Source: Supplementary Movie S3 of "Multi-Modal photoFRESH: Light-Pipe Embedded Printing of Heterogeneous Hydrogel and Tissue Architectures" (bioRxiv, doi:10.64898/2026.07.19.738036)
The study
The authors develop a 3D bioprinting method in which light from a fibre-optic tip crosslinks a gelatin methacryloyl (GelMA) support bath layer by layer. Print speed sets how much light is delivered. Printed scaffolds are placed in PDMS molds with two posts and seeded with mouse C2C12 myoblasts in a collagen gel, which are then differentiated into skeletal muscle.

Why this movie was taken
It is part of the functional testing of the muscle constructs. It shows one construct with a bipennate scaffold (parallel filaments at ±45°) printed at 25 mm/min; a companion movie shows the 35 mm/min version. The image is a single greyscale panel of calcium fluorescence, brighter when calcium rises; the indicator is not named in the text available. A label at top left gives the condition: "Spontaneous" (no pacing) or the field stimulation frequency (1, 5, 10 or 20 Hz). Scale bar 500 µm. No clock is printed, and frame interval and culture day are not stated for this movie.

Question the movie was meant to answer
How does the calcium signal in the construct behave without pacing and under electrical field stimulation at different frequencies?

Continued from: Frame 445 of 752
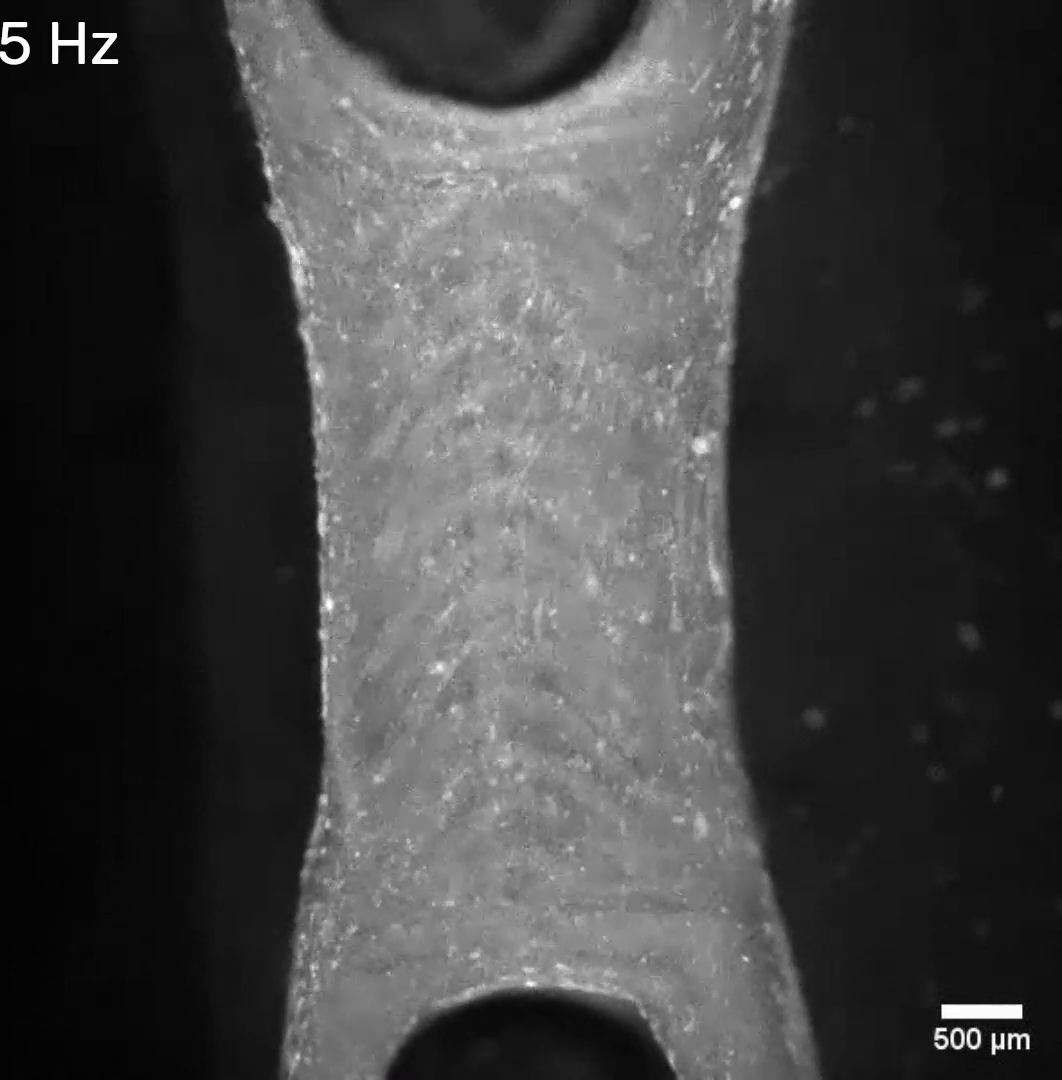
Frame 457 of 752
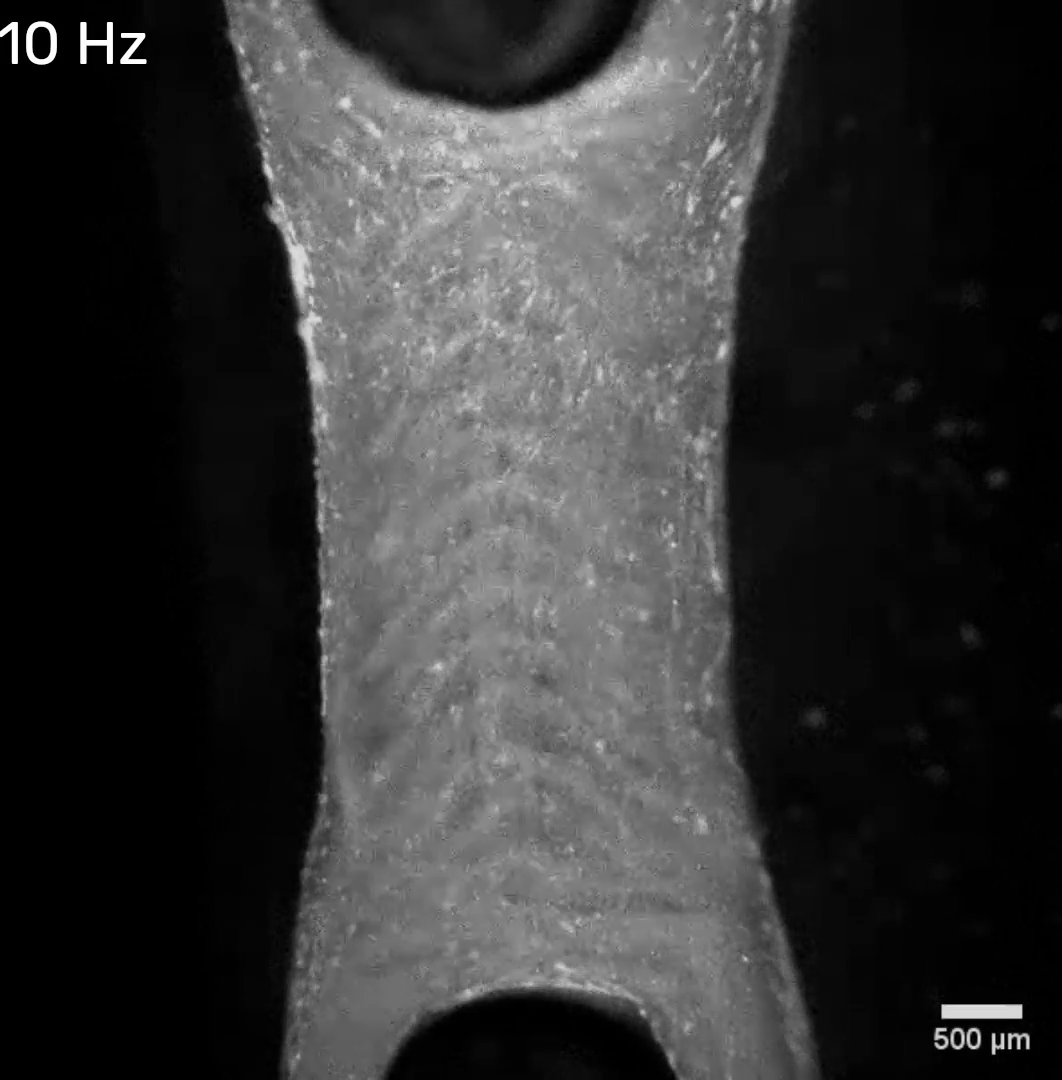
The construct is now paced at 10 Hz, and many of its muscle cells have high calcium together, most strongly in the half nearer the upper post. The clip is fading in, so I rely on contrast within the tissue. By frame 455 the upper left-edge strip already stands out, and by 457 it is intensely bright, along with short, mostly oblique interior cells and cells near the upper right margin. The lower left edge and lower interior are less prominent. Fewer cells there may be responding at this instant, or their calcium may be at a different phase.

At the end of the 5 Hz clip, cell contrast had largely fallen between 445 and 447, so SERCA was still clearing calcium quickly. In real time, 10 Hz leaves only about three frames, roughly 100 ms, between pulses, so slower cells may now carry calcium over into the next release. These few frames cannot distinguish one transient from summation. The tissue already sits about 30 µm to one side of its resting place at 1 Hz, with its lower right part about 25 µm closer to the upper post, similar to the peak of a 5 Hz twitch, so the muscle is shortened now.

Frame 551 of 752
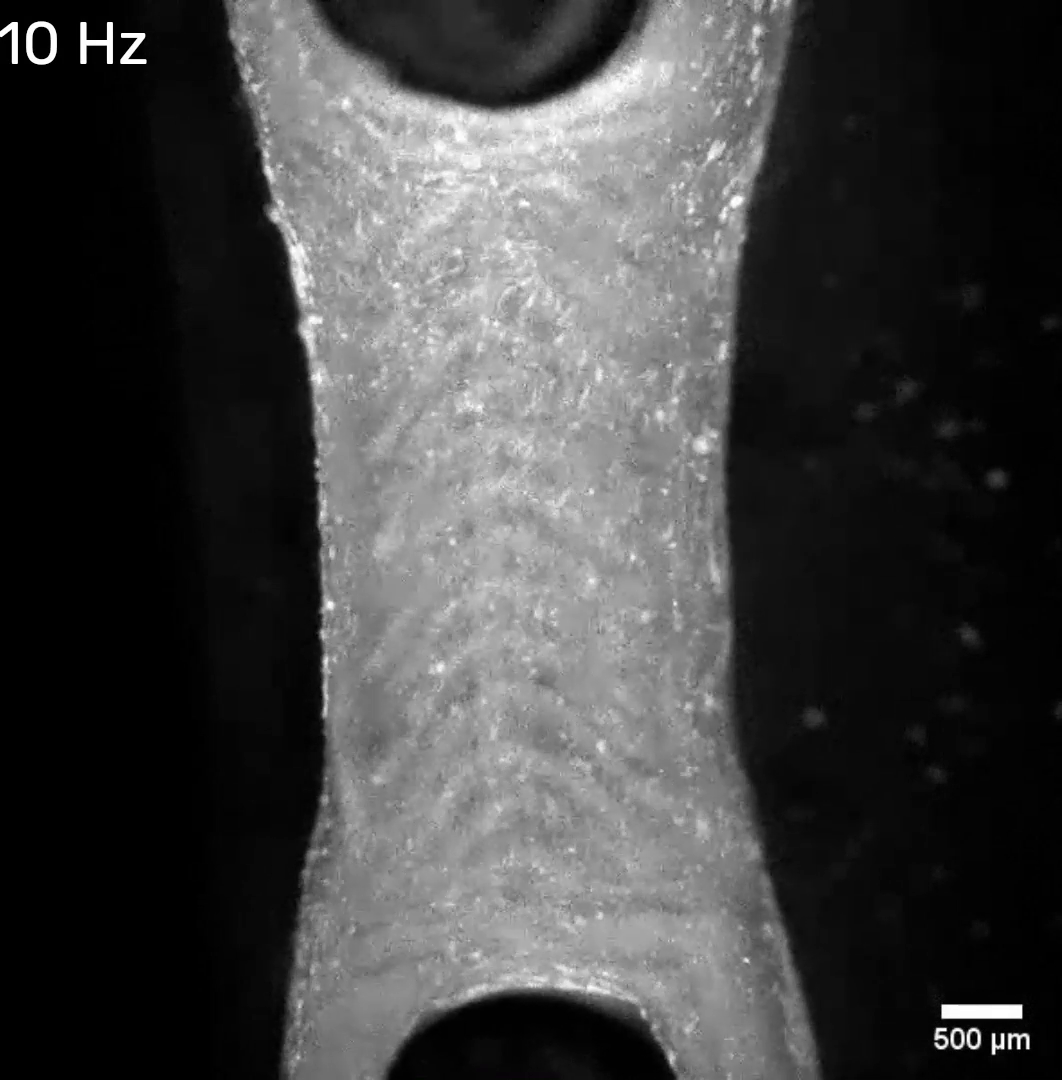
At 10 Hz, many muscle cells keep calcium raised between pulses, the first clear sign here that transients are partly fusing. The upper left-edge strip, short oblique cells below the upper post and strips at the upper right margin stay lit, but their calcium still ripples: the left strip swings by about a fifth of its brightness, against about half at 5 Hz. The views taken here are too far apart to follow each pulse, yet the ripple fits cells answering a train near 10 Hz with too little time to empty the cytosol. The thinner left strip at 551 lies on the falling side of one such ripple, with the trough near 553.

Beneath the ripple the left strip slowly loses brightness from 459 onward, while tissue beside the upper post does not, so release per pulse is probably declining mildly through partial store depletion or reduced excitability. A sudden brightening near 495 affects even the field outside the tissue, so it comes from imaging rather than calcium.

The upper half stays more active throughout. The tissue stays displaced by about 25–40 µm with only a small tremor, which suggests contraction held between pulses instead of separate twitches.

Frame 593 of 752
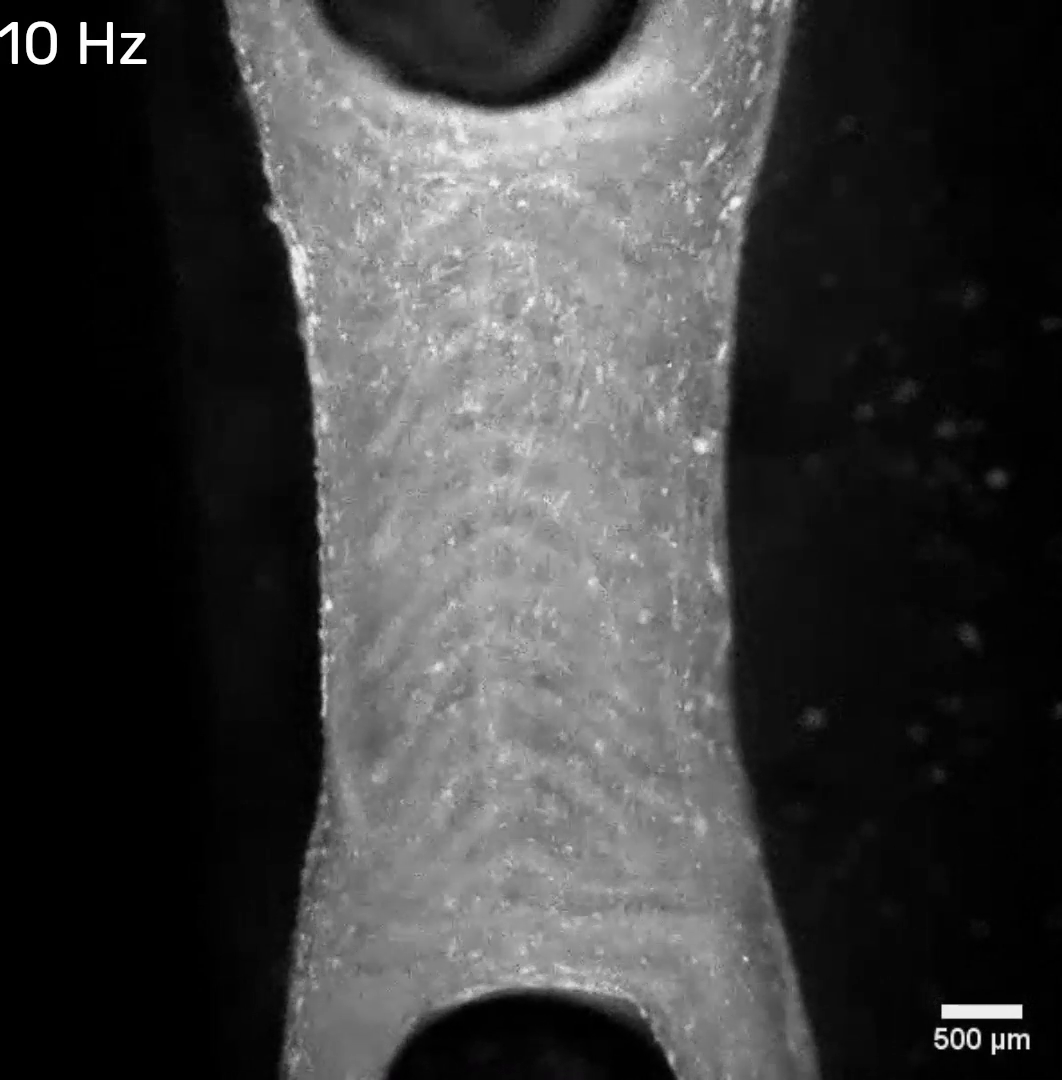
Under continued 10 Hz pacing, the muscle cells hold calcium raised without a return to rest, while a ripple persists, so fusion remains partial. The upper left-edge strip and many short oblique cells below the upper post stay lit from 551 to 593, swinging up and down by roughly a fifth in the left strip. Release and SERCA uptake are probably close to balance, with each pulse adding more than can be cleared in 100 ms; slow dye unbinding could also smooth the signal.

The balance is slowly shifting down. Averaged over the ripple, the left strip is about a tenth dimmer near 590 than around 500, and interior cells also stand out less, while tissue beside the upper post loses only about 2%. That difference suggests mild fatigue rather than bleaching alone, from partly emptied stores or sodium channel inactivation, though video compression blurs some fine detail.

The upper-half bias persists. The tissue keeps its displaced position and trembles by only a few micrometres, far less than the 20–30 µm twitches at 5 Hz. Shortening is probably held rather than absent, as expected when calcium no longer falls to rest between pulses.

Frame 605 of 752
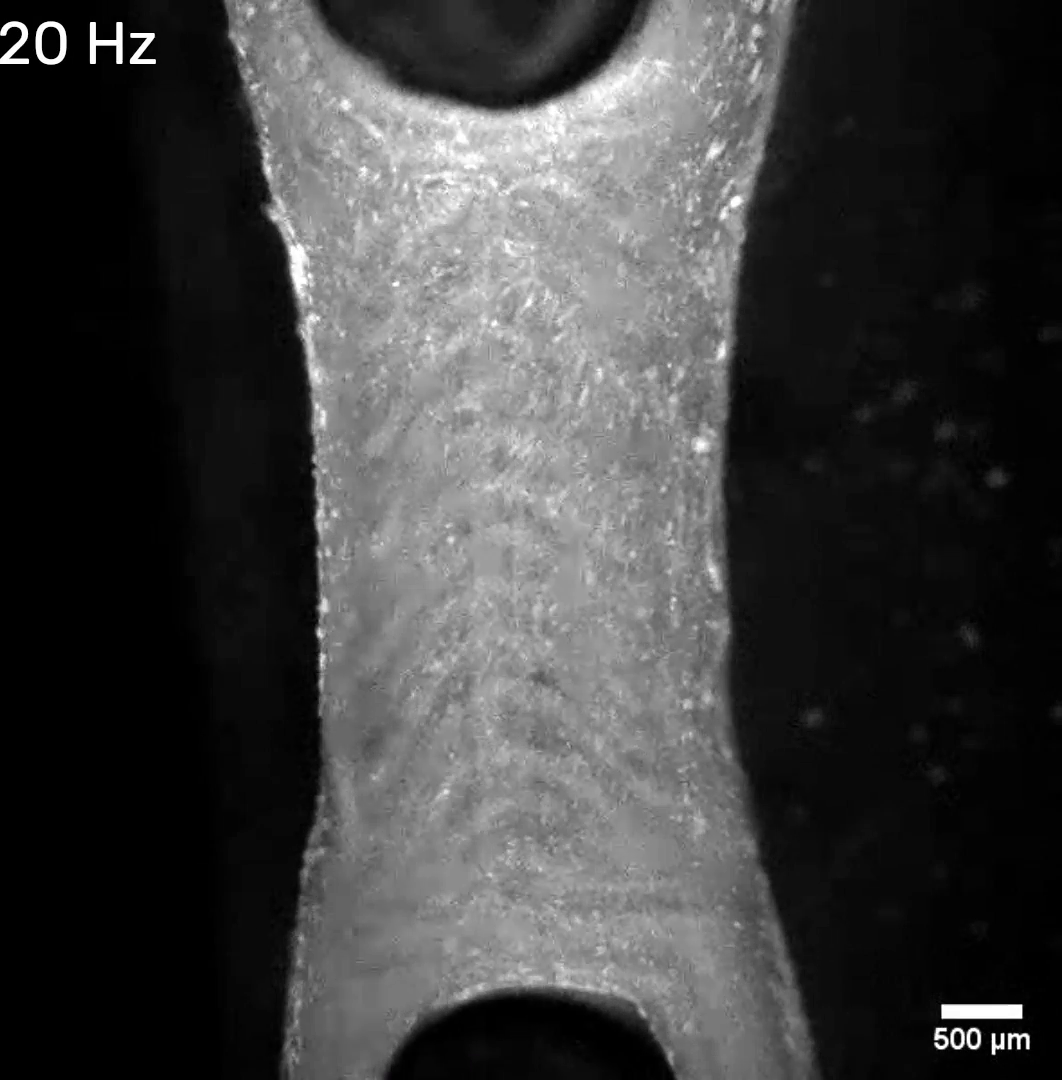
The construct is now paced at 20 Hz, and many of its muscle cells have high calcium together. The left-edge strip below the upper post already stands out at 601, while the clip is still fading in, so release was probably under way when the clip began. By 605, with the scale bar back at full brightness, that strip is intense. Many short oblique interior cells and lengthwise strips near the right margin are also lit, and more interior cells stand out than at 593, although compression blurs both views.

In real time, pulses would come about every 50 ms, far less than the roughly 200 ms most cells took to clear calcium at 1 Hz, so summation towards a tetanus-like plateau is expected. In other C2C12-derived engineered muscle, force keeps rising up to about 35 Hz (PMC9421439). These few frames cannot yet show a plateau.

The renewed response argues against lasting fatigue from 10 Hz, though the rest between clips is unknown. The upper-half bias remains. The tissue is displaced at least as far as at 10 Hz, with the lower half some 40–55 µm from its 1 Hz resting place, so it is probably strongly contracted, although a small change of resting position between clips cannot be excluded.

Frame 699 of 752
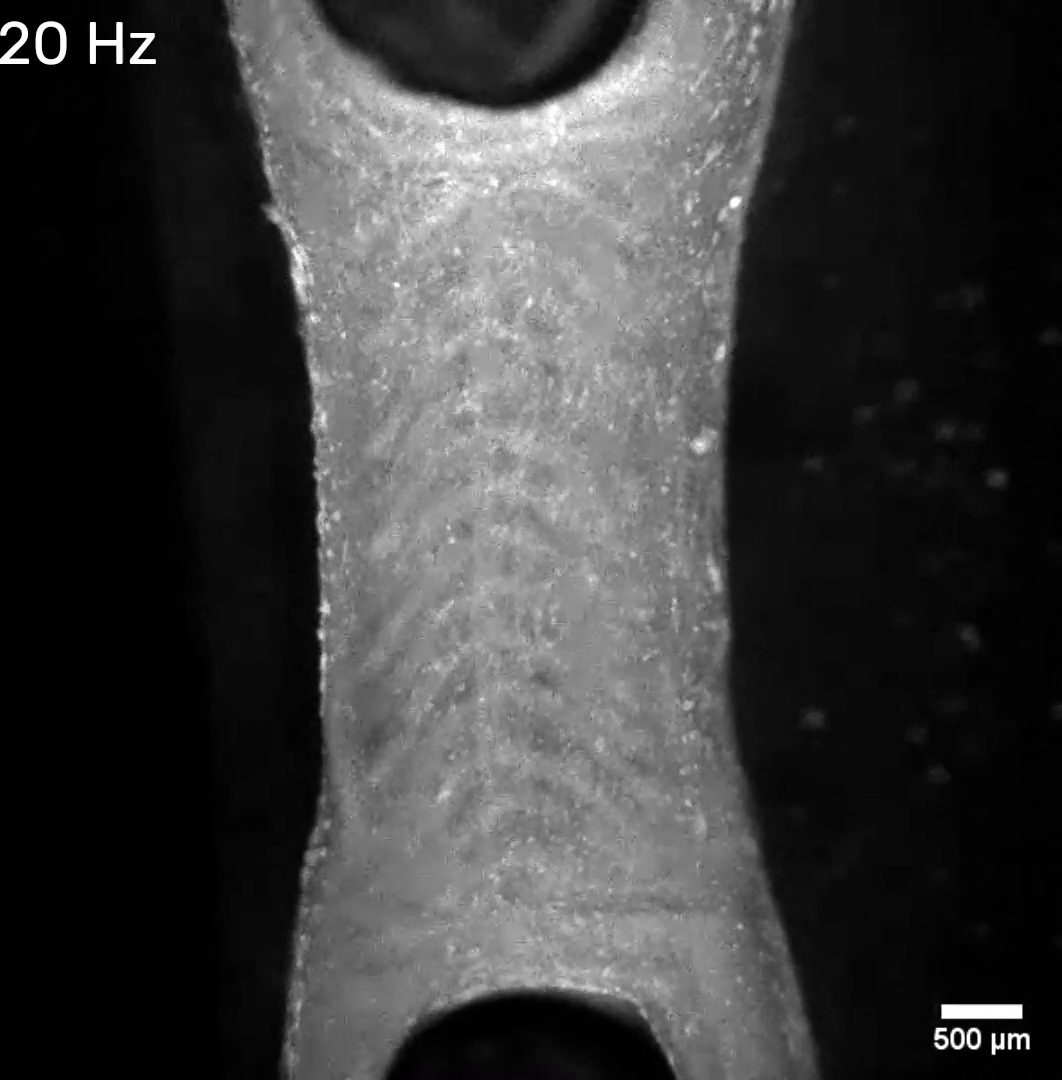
At 20 Hz the muscle cells hold calcium raised on a nearly smooth plateau, which then sags slowly, so a fused, tetanus-like response is weakening during stimulation. The ripple that was about a fifth of the left strip's brightness at 10 Hz is now only a few percent. The left-edge strip below the upper post is intense at 605, declines steadily from the start, and by 699 has lost roughly an eighth of its brightness, looking thinner and greyer. Many short oblique interior cells also lose contrast, leaving the scaffold chevrons easier to see. If playback is real time, this decline takes about three seconds, much slower than SERCA clearing a single transient.

Release per pulse is probably falling, through partial store depletion, RyR1 inactivation, or sodium channel inactivation that makes cells miss pulses; calcium alone cannot separate these. A similar sag appeared at 10 Hz. Bleaching is less likely as the main cause, because tissue beside the upper post dims by only about 1%. Strips near the upper right margin stay lit but lose about 8%, so the decline is uneven.

The tissue stays displaced and creeps back by only some 5–10 µm, which suggests held contraction easing slightly as calcium falls.

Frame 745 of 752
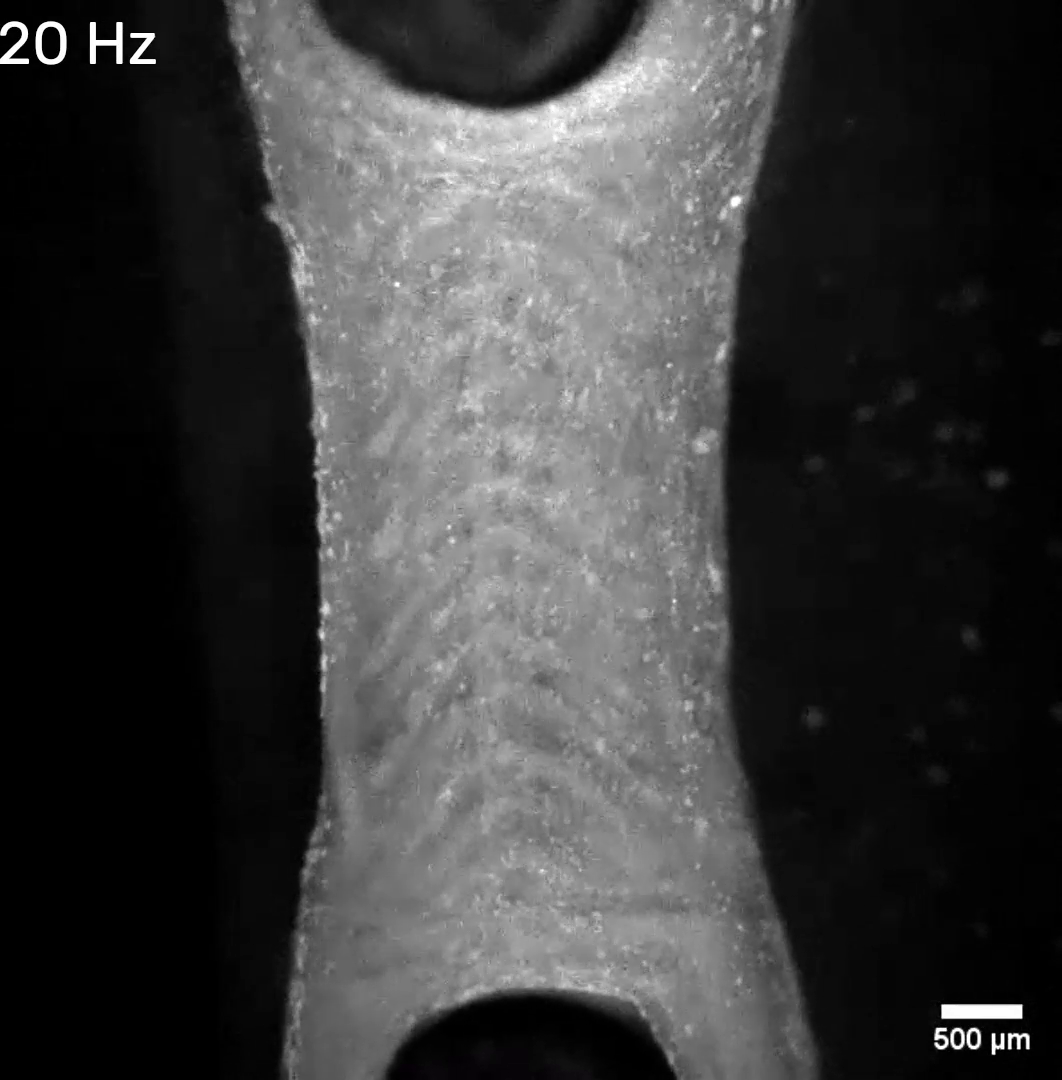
The muscle cells keep calcium raised to the end of the 20 Hz record, with the slow sag continuing and no sudden return to rest. From 699 to 745 the left-edge strip below the upper post loses a further few percent, about the same gentle slope as before, and interior cells and upper right strips change by only 1–3%. At 745 the strip is thinner than at the start of the clip but still stands out, and short interior cells look softer partly because compression smooths them. Pacing therefore probably continues, with SERCA uptake and repeated release still close to balance at a slightly lower level.

The continuing sag supports fatigue of release over many pulses, through partly emptied stores, RyR1 inactivation or missed action potentials. Bleaching may add more here, because tissue below the upper post also dims by about 3% in this stretch.

The tissue has crept back only a few micrometres and remains some 30–45 µm from its 1 Hz resting place, so it has not relaxed. That fits a contraction still being held, although a changed resting position between clips is possible.

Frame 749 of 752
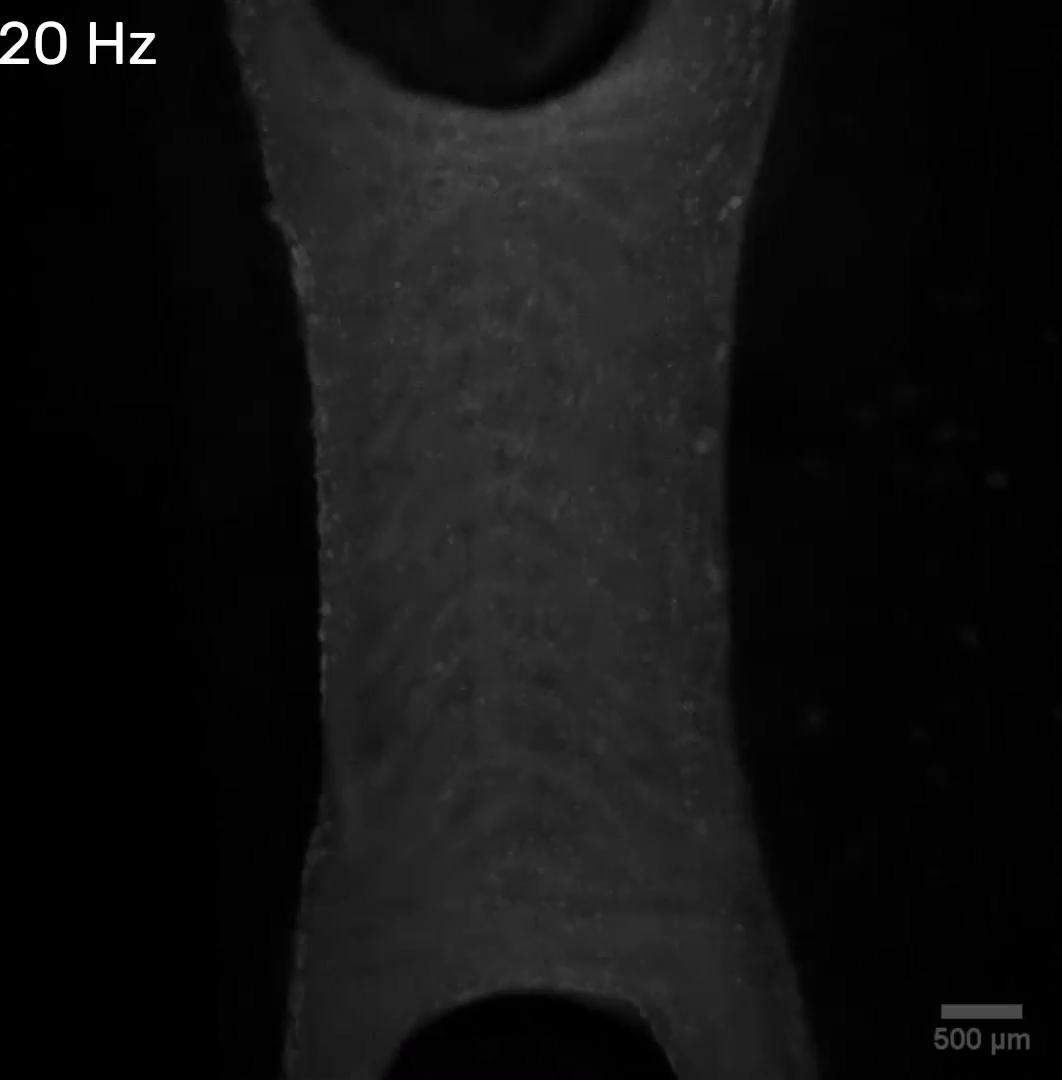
The muscle cells do not visibly change state in these last frames: the tissue darkens steeply through 749, but the scale bar dims alongside it, so this is the clip fading out and not SERCA clearing calcium.

Within the fading tissue, the left-edge strip below the upper post and the upper right strips keep the same brightness relative to their surroundings as at 741–745. The calcium raised by the 20 Hz train therefore appears to be still held when the record ends.

The end of pacing, the fall of calcium after a fused response, mechanical relaxation, and recovery of the stores from the sag are not shown, so none of them can be judged here.

